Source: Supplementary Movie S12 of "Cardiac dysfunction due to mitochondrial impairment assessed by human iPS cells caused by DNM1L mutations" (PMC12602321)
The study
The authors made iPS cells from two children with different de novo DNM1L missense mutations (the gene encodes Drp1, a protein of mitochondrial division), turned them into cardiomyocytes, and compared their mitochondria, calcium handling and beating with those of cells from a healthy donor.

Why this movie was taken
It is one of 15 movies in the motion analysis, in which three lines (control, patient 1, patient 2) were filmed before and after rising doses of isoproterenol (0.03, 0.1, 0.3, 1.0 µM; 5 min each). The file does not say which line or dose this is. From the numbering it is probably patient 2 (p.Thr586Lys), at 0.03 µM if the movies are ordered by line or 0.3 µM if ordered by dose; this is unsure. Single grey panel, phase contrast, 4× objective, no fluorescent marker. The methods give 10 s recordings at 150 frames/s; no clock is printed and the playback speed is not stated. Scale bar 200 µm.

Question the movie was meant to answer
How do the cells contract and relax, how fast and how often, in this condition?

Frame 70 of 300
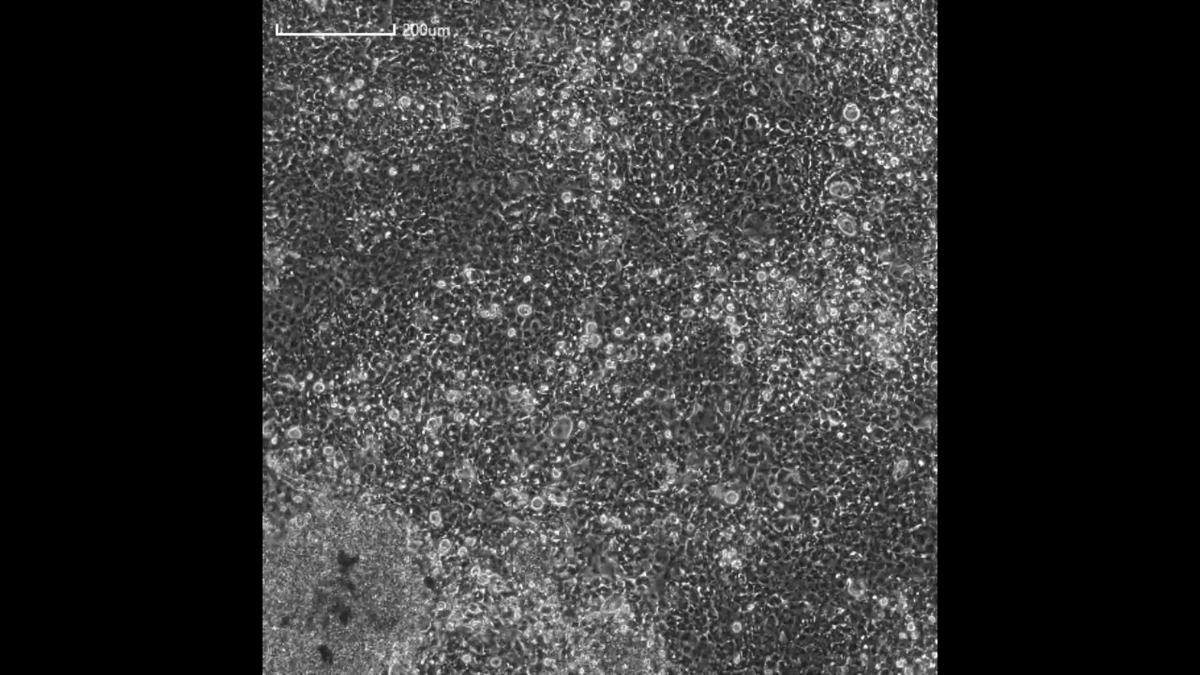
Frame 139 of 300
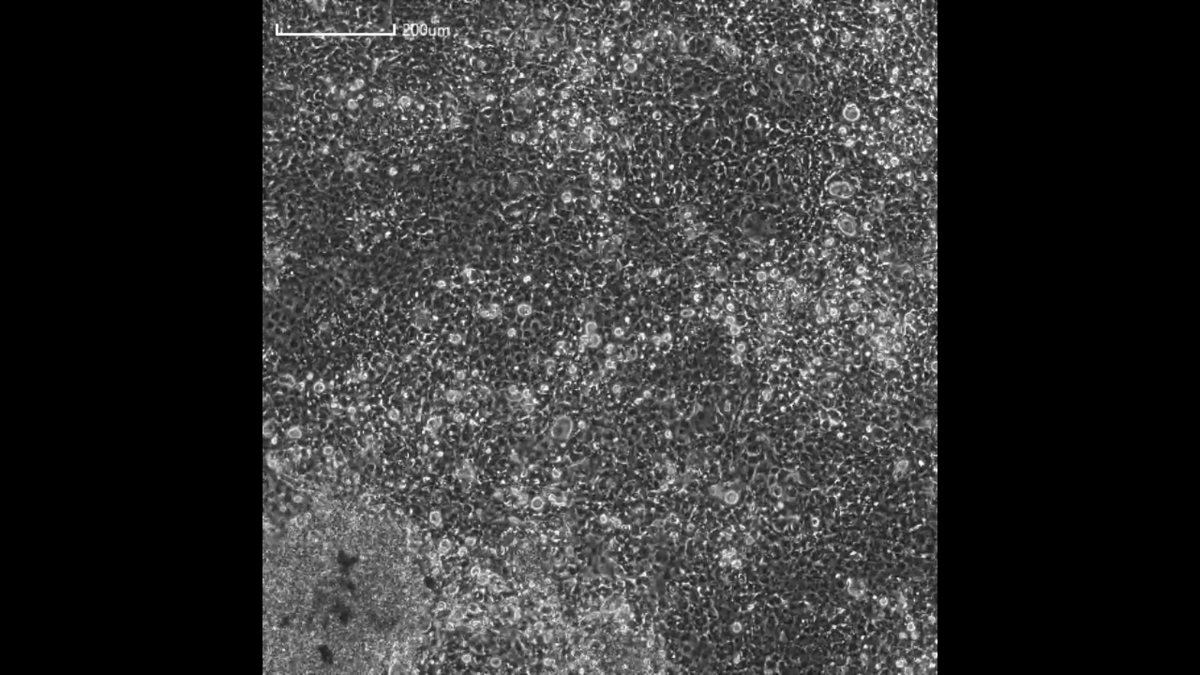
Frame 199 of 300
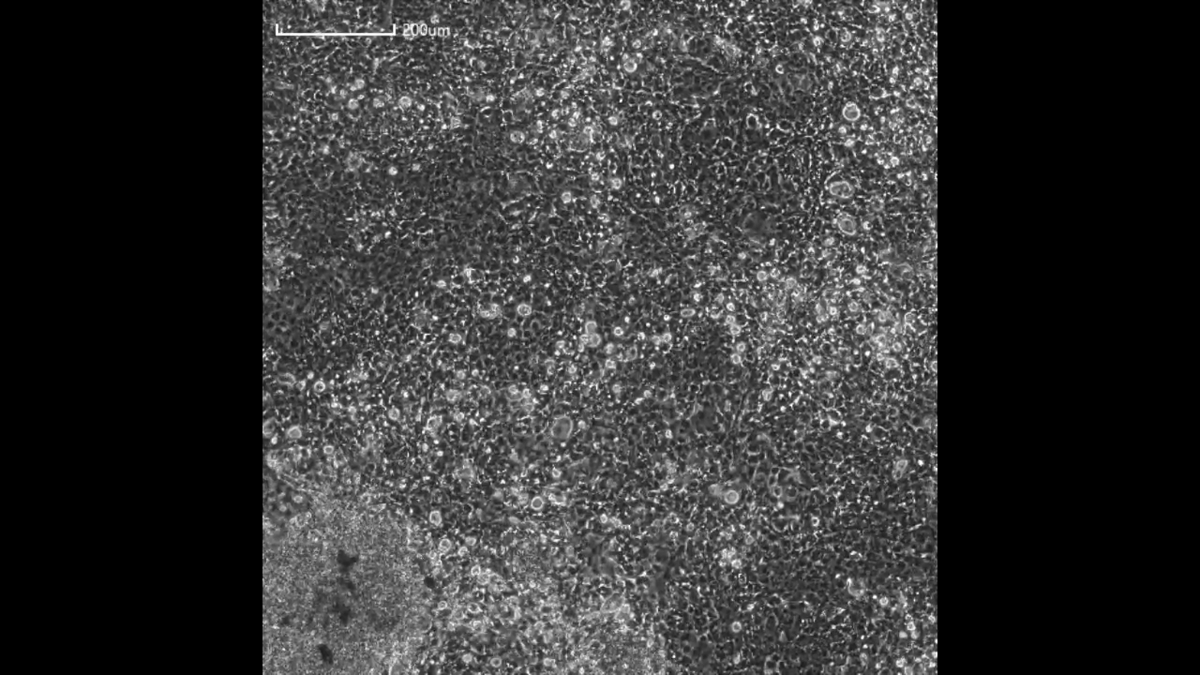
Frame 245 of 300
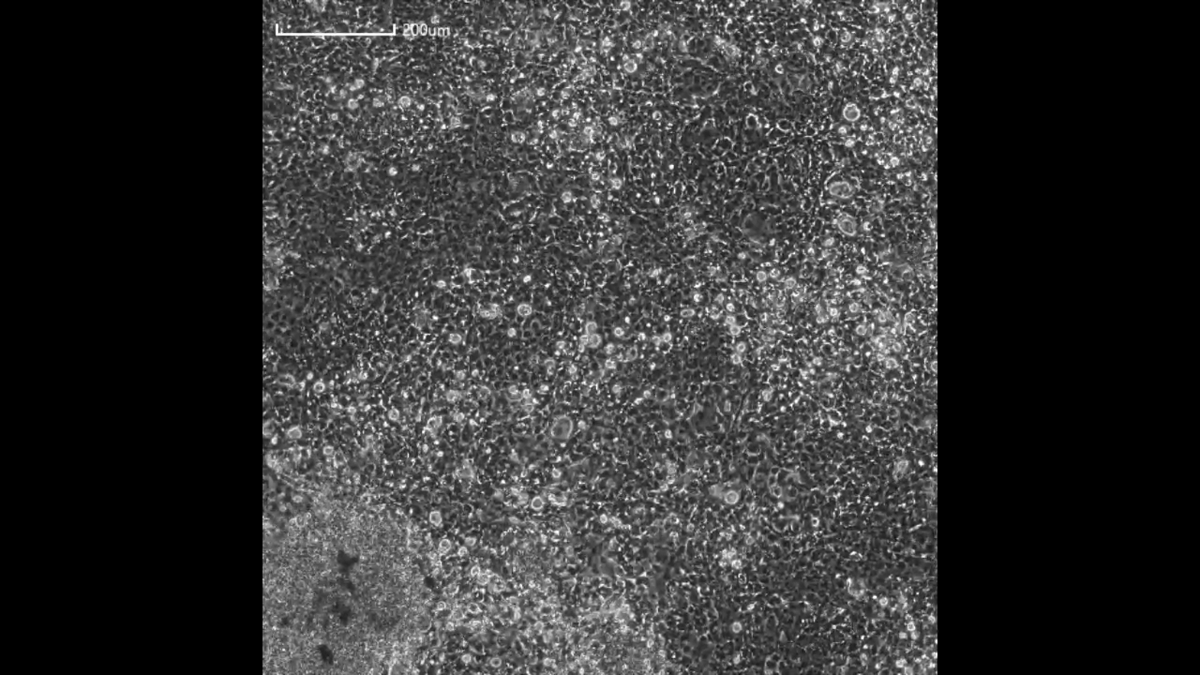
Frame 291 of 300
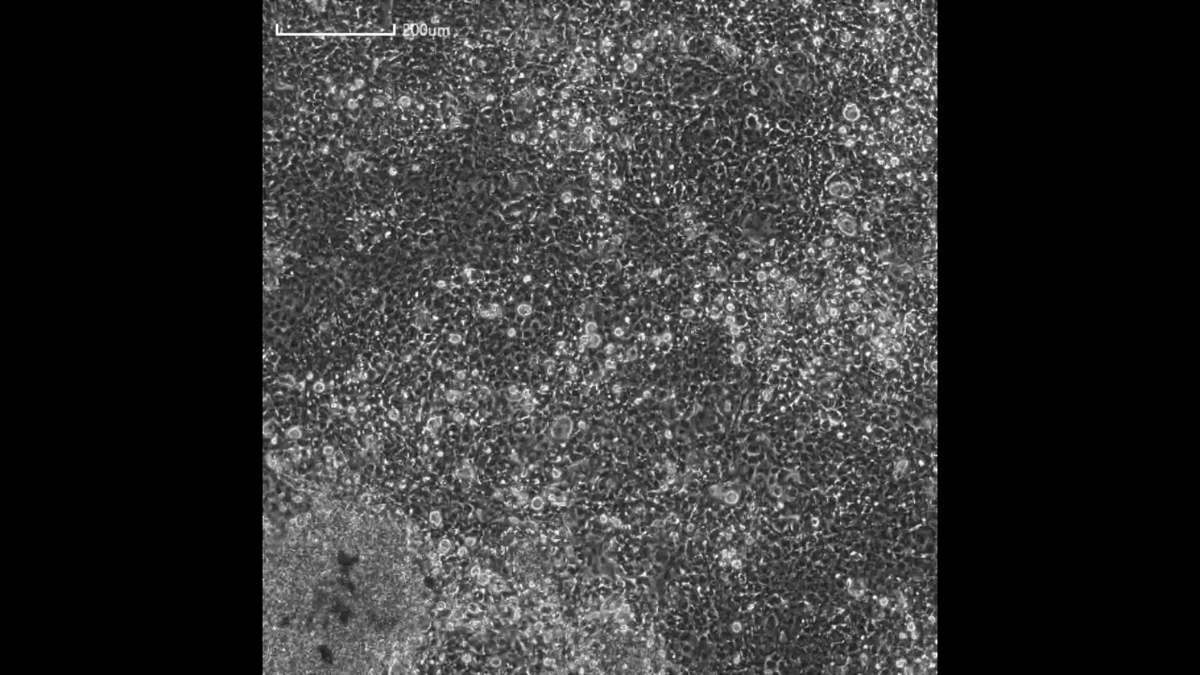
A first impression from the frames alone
Regions pull in turn within each beat, and many cells reverse direction before resting. In the kymograph, several neighbouring borders along the line shift one way at the start of each beat, then the other way past rest, then return. Seven complete beats repeat this. My earlier tracking found early and late displacement directions nearly unrelated, about half of the cells reversing, and a pattern correlation of 0.9 or more between beats. Motion at this scale is heavily damped, so inertial overshoot is unlikely. The late phase therefore probably means that another cell group is still pulling, or pulls later, while this one lets go. Ordinary conduction should cross the field within about a frame, so conduction delay alone explains a multi-frame sequence poorly. Differences in contraction duration, strength or anchorage between cell groups fit better. Multiphasic motion is known from other iPS-derived monolayers on rigid plastic (PMC9299844), so it need not be a Drp1 effect. In the probable control movie S1, however, cells moved out and back along one path. Uneven mitochondrial supply or calcium clearance between cells is a guess worth testing.

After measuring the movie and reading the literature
Heart-cell sheet pulls in turns each beat
In one filmed field of heart cells, probably from patient 2, about four in ten measured spots move one way and then back past rest in a pattern that repeats every beat, because neighbouring patches shorten at different times; one probable control field hardly does this, but similar motion is already known from non-patient cells on stiff dishes, and the cause was not tested.

What cannot be decided comes first. There is one field per line, and no calcium, voltage, force or focus record, so neither a mutation effect nor active late pulling has been tested.

What is seen is firm for this field. Patches were tracked against the rest frame before each of seven beats. The early displacement map is unrelated to the late one (cosine about 0), yet maps repeat between beats at 0.83-0.98. By the second tracker 39% of 1,272 moving patches swing back past rest by more than 0.3 of their main excursion, and 29% do so in all three beats. The movement is under a pixel in a compressed file, so I drew known motions on the same image: one-path motion gave 0-0.3% and the measured motion came back at 40%. Still, the tracker explains only half of the local image change here.

Shared fields and beat rates suggest that the movies run by line at real time. On that inference the control field shows 0-1%, patient 1's 10%, and patient 2's single field 39% before drug, 39% at 0.03 uM and 63% at the next dose. The control moves about four times as far. With common motion removed and amplitude matched, the contrast narrows to 4% against 21%, 35% and 46%.

Local strain tells more about cause. Of 612 strongly deforming patches, 145 change between shortening and stretching within the beat, in nearly equal numbers each way; 1 of 612 does in each control movie. Motion begins within about 46 ms, but 31% of shortening patches start over 100 ms after that, unrelated to where motion starts. Conduction delay alone is therefore a poor account, although the straight-wave test had no positive case to validate it. Patches pulling in turn fits. Different contraction duration is not clearly the cause, since onset varies more than end in this movie. Recoil of stretched, unevenly anchored patches remains possible.

The source paper plots rates and field-mean speeds only (Fig. 5; Fig. S5). The phenomenon is known: non-patient monolayers on rigid plastic show repeatable multi-peaked motion in nearly half of squares, with uniform voltage (PMC9299844). New here is only the signed-strain description in one probable patient field. The possible rise with isoproterenol contrasts with that paper, but theirs was paced and this is one unpaced field. A field-mean 'relaxation speed' may include patches still shortening (inference).

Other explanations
1. Compression or tracker artefact, about 3%. Against: repeats between beats, two trackers, one-path controls 0-0.3%. For: sub-pixel motion, half the image change unexplained.
2. Larger common motion hides reversal in the control (a rival for the comparison only). With broad motion removed and amplitude matched at 0.3-1.2 px: S1 4% of 943, S2 4% of 904, S6 18% of 1,064, S11 21% of 1,075, S12 35% of 987, S13 46% of 890. So masking explains part of it: S11 falls from 39% to 21% and control rises from 0-1% to 4%.
3. Conduction delay alone, about 7%. Against: 46 ms spread and no relation of strain onset to first motion. But the straight-wave test was not shown to detect a wave: its R2 for strain onset is 0.00-0.03 in every movie. First motion in S12 has a weak slope (R2 0.13, -19 and 28 ms/mm), and 33 ms sampling is coarse.
4. Inertial overshoot, about 1% (knowledge: damped motion).
5. Focus or out-of-plane motion of piled-up cells, about 6%; not tested, piled cells are present.
6. Passive recoil without late active pulling, about 15%; cannot be separated here and overlaps with the best explanation.
7. Drp1 mutation as cause of the line difference, about 10-15%. For: order patient 2 > patient 1 > control. Against: one field per line, different genetic background, sheet texture and movement size.

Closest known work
Nearest: PMC9299844 (opened in part). Non-patient iPS cardiomyocyte monolayers on glass or plastic show multi-peaked local motion beside single-peaked areas, constant from beat to beat, starting synchronously, with uniform voltage; about 54% of squares are single-peaked on rigid plastic and 86% after detachment. Their model attributes it to cell-to-cell differences and adhesion. Same: kind of motion, repeatability, near-synchronous start. Different: they count peaks of motion, not signed reversal or strain, so percentages are not directly comparable. They find no effect of 300 nM isoprenaline on complexity at fixed pacing. Left as new: a signed-strain description in one probable DNM1L field, and a possible rise with dose.
PMC7511828 (opened in part): motion vectors with field potential; direction and order of motion need not follow excitation. No disease line.
PMC13574337 (abstract opening only): sarcomere heterogeneity and substrate stiffness.
PMC5783844 (abstract opening only): SCO2 mitochondrial disease iPS cardiomyocytes; no spatial motion in that opening.
Searches for DNM1L or mitochondrial lines with spatial motion found no match; the search covers open titles and abstracts only.

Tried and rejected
Tracker or compression as the cause. Bulk-motion masking as the whole control difference, though it is part of it. Conduction delay alone, with the weakness that the plane test had no positive case. Longer contraction as the main source in S12. Dose effect not accepted: clean S11 beats give 46% and 39%, S12 40-42%, S13 59% per beat, in one field at different beat rates. Displacement patterns across doses agree only partly (S11-S12 cosine to 0.77, S12-S13 to 0.42), and the movies were not registered. Not tested: focus change, other fields, S3-S5, S7-S10, S14-S15.

